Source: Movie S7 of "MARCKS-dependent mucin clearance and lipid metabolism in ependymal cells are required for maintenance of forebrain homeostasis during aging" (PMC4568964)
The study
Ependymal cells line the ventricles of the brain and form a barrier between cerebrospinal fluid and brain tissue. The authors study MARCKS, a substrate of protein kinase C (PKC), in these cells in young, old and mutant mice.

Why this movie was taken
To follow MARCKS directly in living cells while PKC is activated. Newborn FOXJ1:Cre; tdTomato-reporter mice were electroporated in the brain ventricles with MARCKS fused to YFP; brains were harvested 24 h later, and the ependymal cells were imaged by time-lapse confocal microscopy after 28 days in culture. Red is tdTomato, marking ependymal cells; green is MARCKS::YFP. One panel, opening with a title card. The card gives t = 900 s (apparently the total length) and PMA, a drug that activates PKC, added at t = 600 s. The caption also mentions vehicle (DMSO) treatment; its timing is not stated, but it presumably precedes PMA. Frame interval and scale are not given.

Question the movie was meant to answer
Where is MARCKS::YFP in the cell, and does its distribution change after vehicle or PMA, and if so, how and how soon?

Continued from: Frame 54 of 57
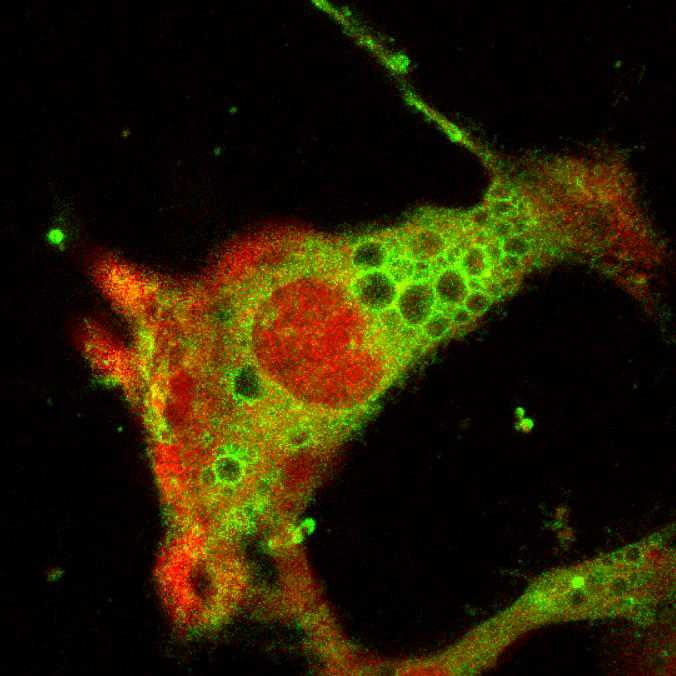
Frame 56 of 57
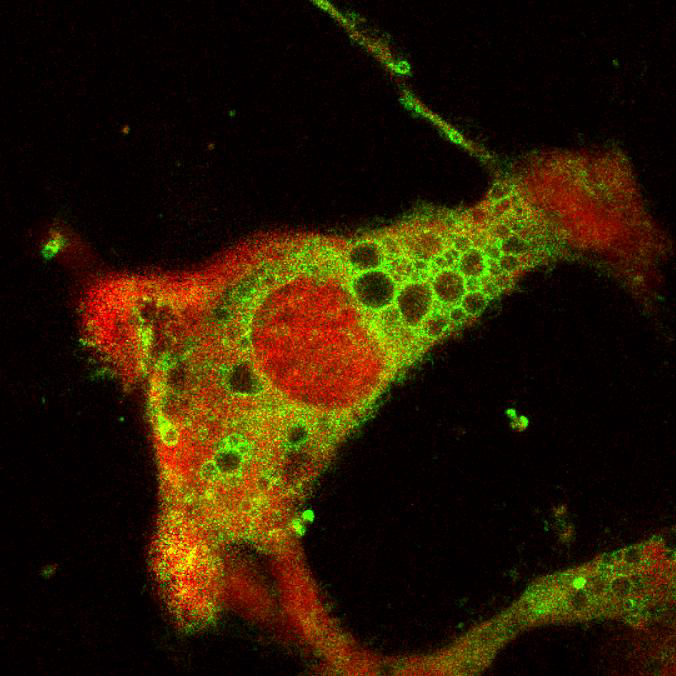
MARCKS stays off most of the plasma membrane, as expected if PMA holds PKC active: the main cell's upper margin and right end lobe are rich in tdTomato but poor in MARCKS, the end lobe having dimmed further, and the nucleus still excludes MARCKS. A freely soluble protein should spread into those lobes much as tdTomato does, yet relative to tdTomato they hold only about as much MARCKS as the nucleus, while the cytoplasm around nucleus and vacuoles holds several times more. The displaced pool is therefore probably not all free in the cytosol, as I implied earlier; part may be bound to small internal membranes. The lower lobe is an exception, gaining speckled MARCKS in this step.

Vacuole rims persist. Small MARCKS-lined rings beside the lower vacuole and on the bright band near the left edge, already present before, are clearer now, and beads on the upper process look hollow, as one did earlier. They are probably existing endosomes or vacuoles coming into focus, rather than newly formed ones.

The two left arms have become one broad lobe, with a faint tdTomato-positive link to the MARCKS-rich remnant. This corrects my reading of simple retraction: the cell is still reshaping, although a focus change could contribute.

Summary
MARCKS probably holds to ependymal membranes through its myristate and basic effector domain, until PKC phosphorylation weakens the second contact. In the untreated baseline (frames 9–16), MARCKS::YFP lined the main cell's edges, fine protrusions, the contact below and vacuole rims. It was scarce in the nucleus. With DMSO (frames 28–37, before about 600 s), it stayed there while ruffles, loops and spikes kept remodelling.

In the first image after PMA (frame 48), MARCKS was still bound: its free-edge peak, cytoplasmic level and vacuole rims matched vehicle. In the next new image (frame 50), the edge peak was gone and cytoplasmic MARCKS had nearly doubled. By frames 52–54, vacuole rims were almost twice as bright as at frame 48, and most spikes were lost by frame 54. tdTomato still filled the cell and the nucleus still excluded MARCKS. The nucleus, vacuole cluster and upper process identify the same cell throughout, but shape and probably focus changed behind the PMA card.

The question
The movie answers where MARCKS goes clearly, and how soon approximately. MARCKS::YFP begins mainly at the plasma membrane, with a vacuolar pool. Vehicle causes no lasting release; the cells barely changed across its card. PMA moves much of it into the cytoplasm between frames 48 and 50, and a nearby tdTomato-rich cell responds alike.

Each post-PMA image is shown twice, so there are only five. If they span the stated 300 s evenly, the switch took about one minute, after an unknown delay behind the card. In the study's Movie S8, a young ependymal cell in acute tissue also keeps edge MARCKS at first after PMA, then shifts it inward over several images; the old cell in Movie S9 shows no clear shift. Few cells and focus changes limit quantification. PKC dependence is inferred from PMA, without an inhibitor or mutant.

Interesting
1. Vacuole rims gain MARCKS after PMA, continuing after the cytosol fills. This suggests capture of released protein more than a resistant pool, though focus may exaggerate it. Photoactivating edge MARCKS, with endosome and lysosome markers and phospho-MARCKS staining, would separate these.

2. Displaced MARCKS stays around the nucleus and vacuoles, while most tdTomato-rich lobes hold, relative to tdTomato, about as little as the nucleus. It may bind internal membranes rather than float freely; I am moderately confident. FRAP and non-myristoylated MARCKS would test this.

3. After PMA, spikes vanish and thin MARCKS-labelled sheets fade. The MARCKS-rich, tdTomato-poor region below the main cell was already reduced to a faint sheet at frame 48, before visible release. I called it a neighbour, but no nucleus is evident, so it could be a thin lamella of the main cell. Its loss may be retraction or focus. PKC may free PIP2 and weaken cortical actin. Spike loss is fairly sure, its cause a guess. Z-stacks, actin and PIP2 probes, and non-phosphorylatable MARCKS with PMA would help.

